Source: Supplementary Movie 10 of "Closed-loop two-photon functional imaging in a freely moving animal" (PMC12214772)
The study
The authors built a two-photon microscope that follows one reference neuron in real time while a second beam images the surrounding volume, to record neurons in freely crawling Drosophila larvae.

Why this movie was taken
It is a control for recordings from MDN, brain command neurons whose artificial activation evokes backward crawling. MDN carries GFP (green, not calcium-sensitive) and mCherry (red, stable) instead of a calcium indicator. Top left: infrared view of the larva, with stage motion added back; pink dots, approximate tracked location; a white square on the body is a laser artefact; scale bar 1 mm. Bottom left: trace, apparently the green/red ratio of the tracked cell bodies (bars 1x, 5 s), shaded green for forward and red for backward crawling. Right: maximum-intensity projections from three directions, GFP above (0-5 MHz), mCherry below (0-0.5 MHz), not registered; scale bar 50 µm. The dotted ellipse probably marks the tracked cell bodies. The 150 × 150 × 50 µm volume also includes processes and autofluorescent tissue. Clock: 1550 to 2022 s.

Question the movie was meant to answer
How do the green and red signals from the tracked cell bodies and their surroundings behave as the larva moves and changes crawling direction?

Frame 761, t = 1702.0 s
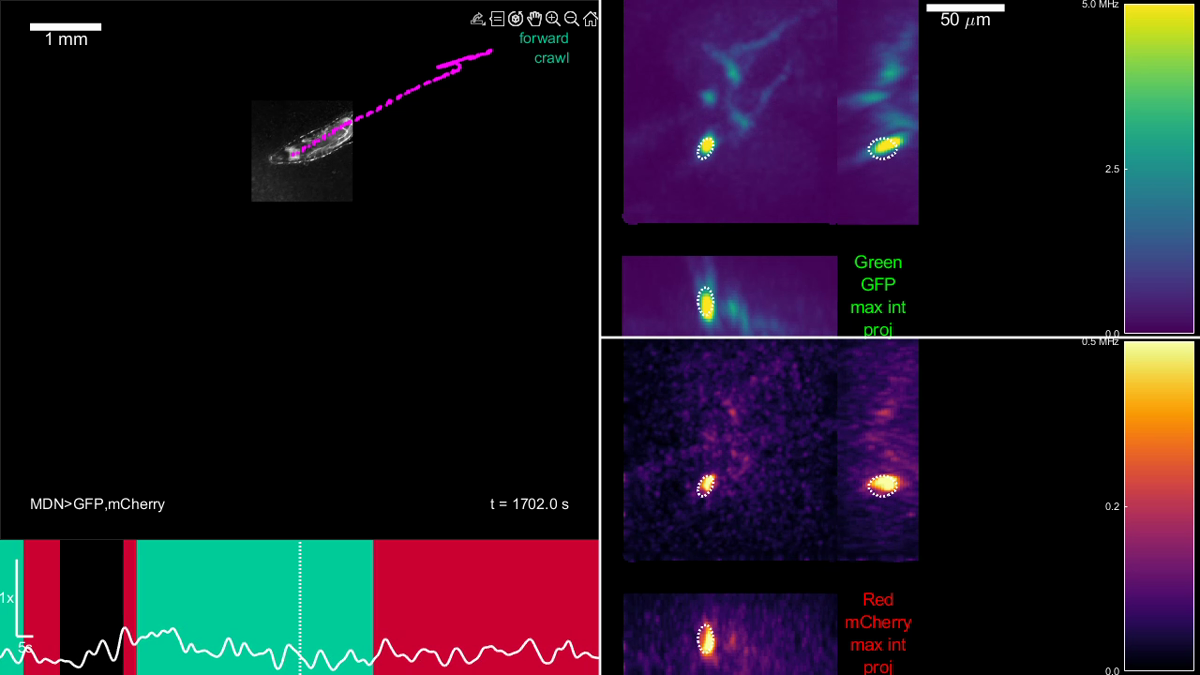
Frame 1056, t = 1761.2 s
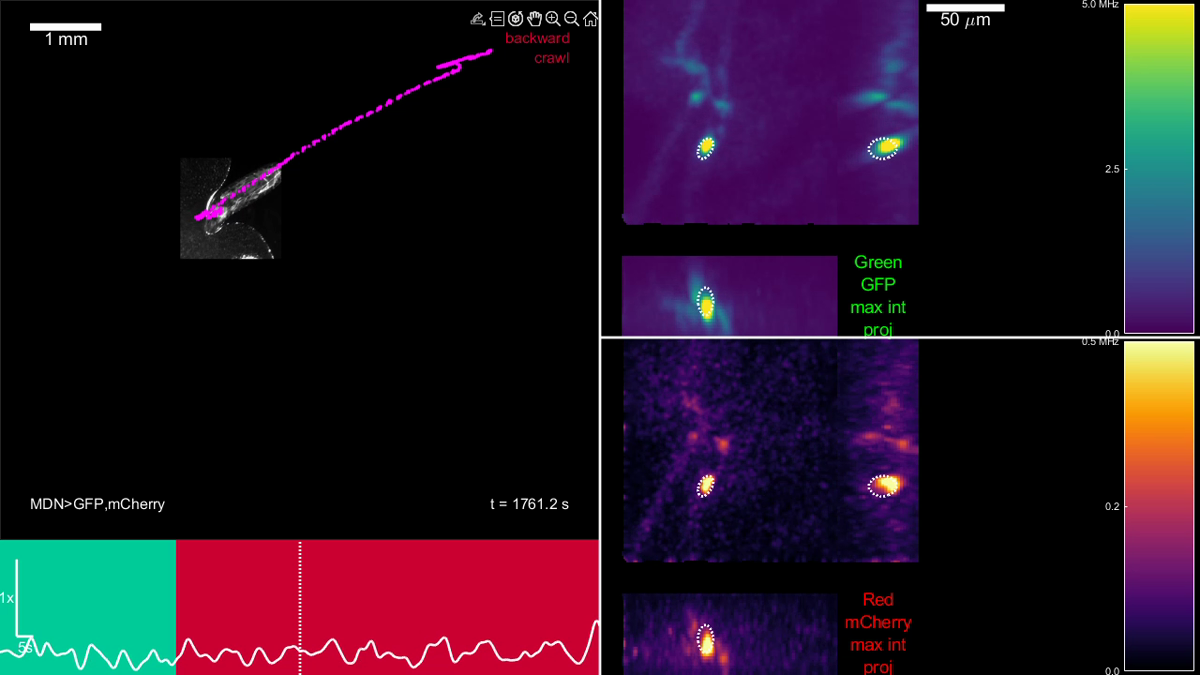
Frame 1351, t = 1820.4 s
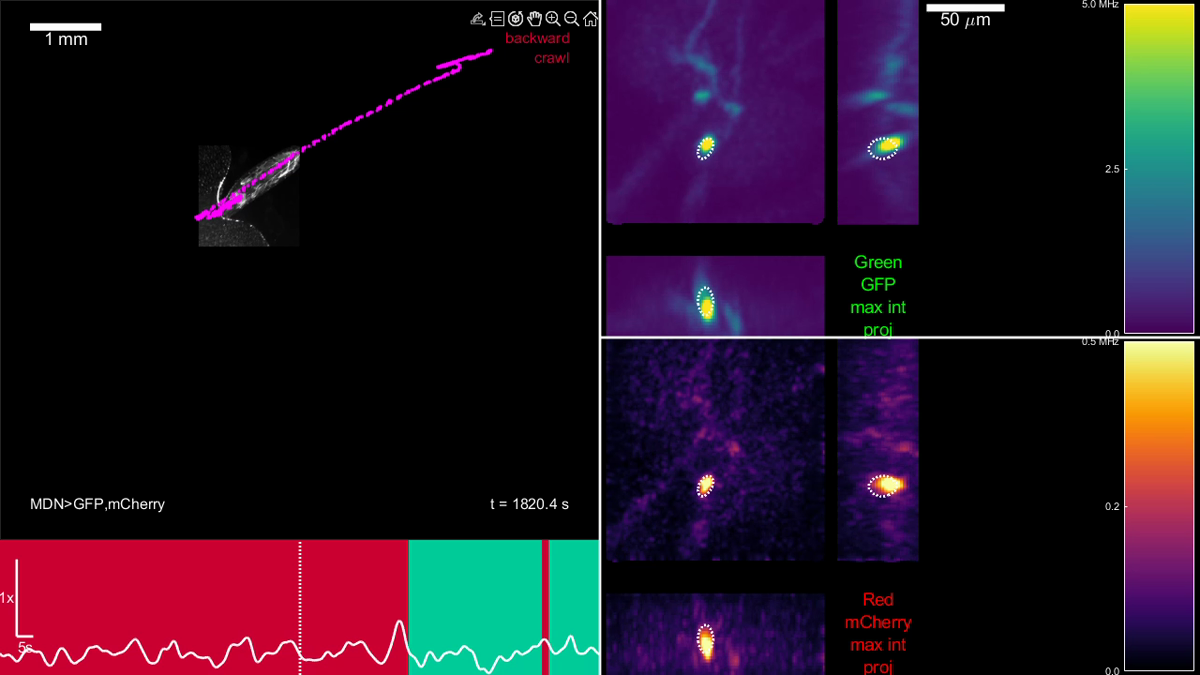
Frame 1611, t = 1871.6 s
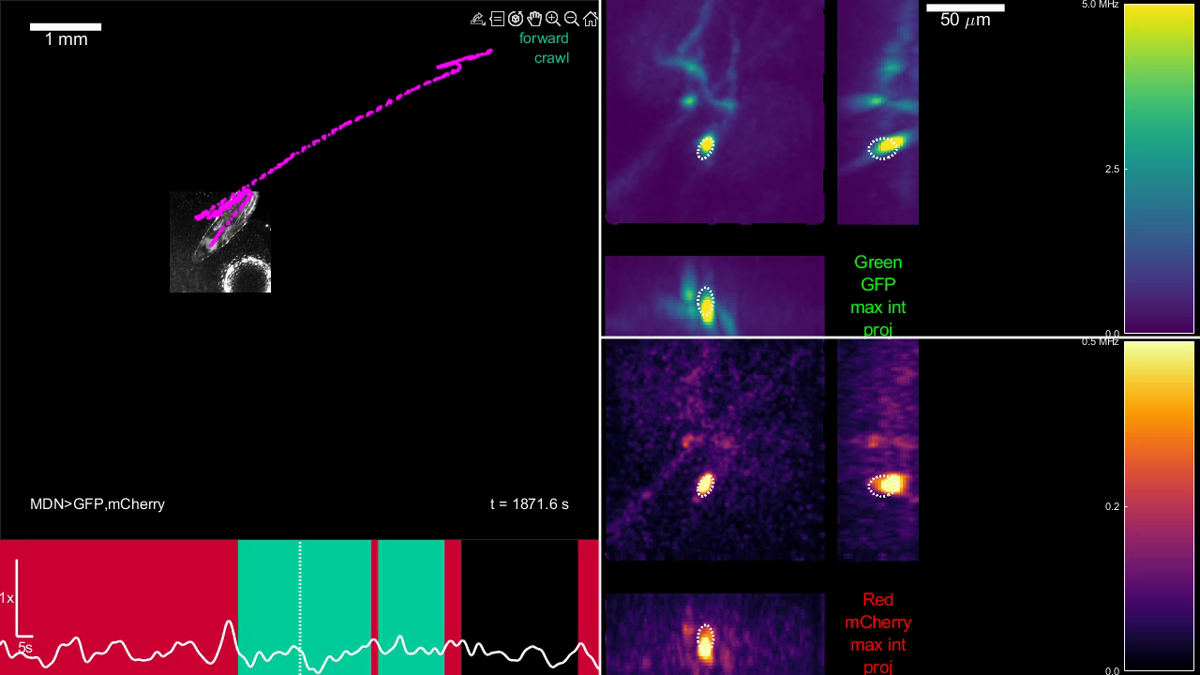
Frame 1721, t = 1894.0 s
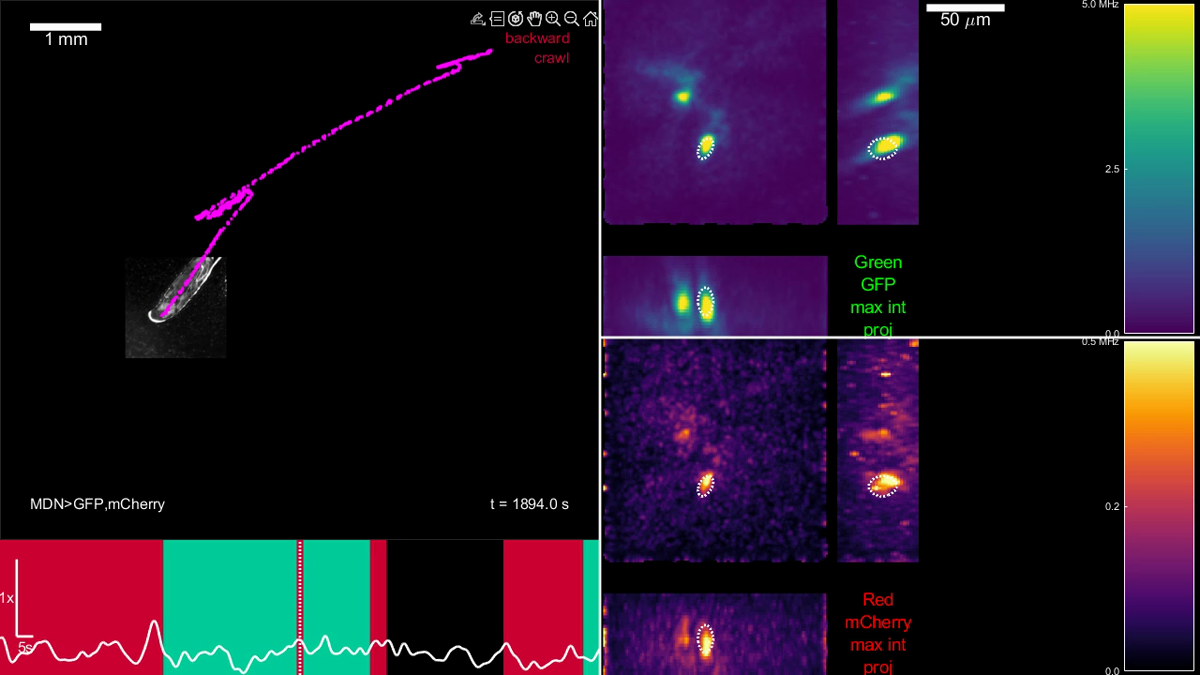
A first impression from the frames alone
Calcium-insensitive green/red ratio crests after individual backward steps. The notes time about ten backward steps, and most are followed within about 2-6 s by a ratio crest, although neither GFP nor mCherry reports calcium. Direction averages are nearly equal (0.28 and 0.29 of the 1x bar), so the control looks clean by bout yet is contaminated at the time scale of a single wave. Inference: each head-to-tail wave jolts or compresses the brain, and the two colours do not lose light equally. A real MDN recording would show the same phase-locking, so time-locking alone cannot prove wave-by-wave firing.

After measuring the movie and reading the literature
Control brain signal swells after backward steps
In one control fly larva whose MDN neurons carry no calcium sensor, the green/red 'activity' ratio rose by nearly a fifth around 10 of 11 backward steps in one long retreat, so pulsing of this size cannot by itself be read as nerve firing.

MDN neurons command backward crawling, and a natural question is whether they fire steadily through a retreat or pulse with each wave. In this larva MDN carries GFP and mCherry, neither of which senses calcium, so pulsing of the green/red ratio needs another cause.

It does pulse, in the one long retreat. I timed eleven backward steps from the larva's position, without using fluorescence. The averaged ratio climbs from a trough about 3.5 s before the step to a crest about 2.4 s after it. In the first reader's 2-6 s window 9 of 11 steps are positive, and 10 of 11 in an earlier window chosen afterwards. The alignment beats randomly shifted steps (p=0.02) and reshuffled intervals (p=0.004). Distinct crests, however, fall in 2-6 s no more often than chance (5 of 11). The swing is about 18% of the normal ratio, because the plotted trace does not start at zero. Two short backward bouts and four forward bouts show no significant locking, though they are short or too smoothed to exclude it. No second control larva is available.

In the one GCaMP larva with a movie, 1 of 3 backward bouts has a crest about 2 s after the step (9 of 11 steps, nominal p=0.024, about 0.07 corrected). Its relative size is 9%, against 16% in the control. This could be the same artefact or real activity; it does not show that every MDN recording is affected. The doubled ratio across that retreat is far larger, so the paper's bout-level conclusion is untouched.

The cause is not settled. Both panels are scaled by one gain that holds the tracked neuron's brightness constant. When the ratio crests, neighbouring neurites brighten in both colours while their own colour ratio does not follow. That suggests the tracked soma briefly loses red counts. But the shared gain explains only about half to two thirds of the swing, the other soma's ratio also rises somewhat, and displayed red around the tracked soma does not fall. Region misplacement and unequal colour loss remain open. Compression of the brain is untested, and saturated pixels prevent direct counts.

The paper plots this trace only at bout scale (Fig. 5b), warns about motion artefacts, and shows stride-locked GFP ratios in the nerve cord during forward crawling (Fig. S3d). The group's 2023 paper reports about 20% fluctuations in A27h GFP controls but 'no modulation' for MDN GFP. What is left as new is narrow: a step-locked swing in one MDN control larva during retreat. Step-aligned raw counts from the other six MDN>GFP larvae would settle whether it is general.

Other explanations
Shares as main cause; red loss by optics or unknown means takes about 40% and red loss by region misplacement part of item 1.
1. Region misplacement or axial tracking lag (the region follows red only): about 25%. For: the soma sits off the drawn ellipse in frame 1201; red soma z correlates with the ratio, rho 0.54, and red y, rho -0.49. Against: green x, y and z show little link (rho -0.11 to -0.37).
2. Unequal loss of the two colours across the field (the first reader's version; separate excitation lasers): about 20%. For: contralateral soma G/R slope 0.32; small step-timed G/R changes in neurites and background. Against: neurite G/R does not follow the crests.
3. Autofluorescent oesophagus entering the region: about 7%. The paper puts it about 10x dimmer than the GFP soma, so 18% is hard to make.
4. Chance alignment of two quasi-periodic signals: about 5%. For: one bout, 11 steps, other bouts null. Against: p=0.020 and 0.004.
5. Real change in GFP or mCherry brightness (e.g. pH): about 3%; not tested.

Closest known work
Nearest: PMC10303936 (opened; same group, earlier microscope). Same: A27h>GFP;mCherry G/R fluctuates by about 20% with small motion-linked modulations. Different: neuron, direction, optics. For MDN it states 'no modulation' of GFP/mCherry in forward and backward crawling, and GCaMP elevated 'without modulation' in retreat; I did not see its supplementary traces.
PMC12214772 (source, opened): Fig. S3d, stride-aligned GFP ratio in forward-crawling VNC.
PMC9518861 (opened): C. elegans GFP/RFP controls carry motion artefacts, and a plain ratio leaves channel-independent noise; same principle, not step-locked.
PMC6097840: search result only, not opened. Karagyozov et al. 2018 (Cell Reports): not found in the searchable set, not read.
LEFT AS NEW: a step-locked swing in the MDN soma control during backward crawling, in one larva.

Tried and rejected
First position extraction failed on panel borders, redone; first colour-map inversion crashed, redone in a check. Distinct crests in exactly 2-6 s: not above chance. Locking in two short control backward bouts, four forward bouts and two shorter GCaMP bouts: not detected; most are too short or too smoothed to exclude it. Soma-to-ellipse displacement as sole cause: mixed. Whole-field colour imbalance: not supported by neurites, partly supported by the contralateral soma. Raw soma counts: impossible from saturated, gain-adjusted projections. Movie 4: no backward steps.

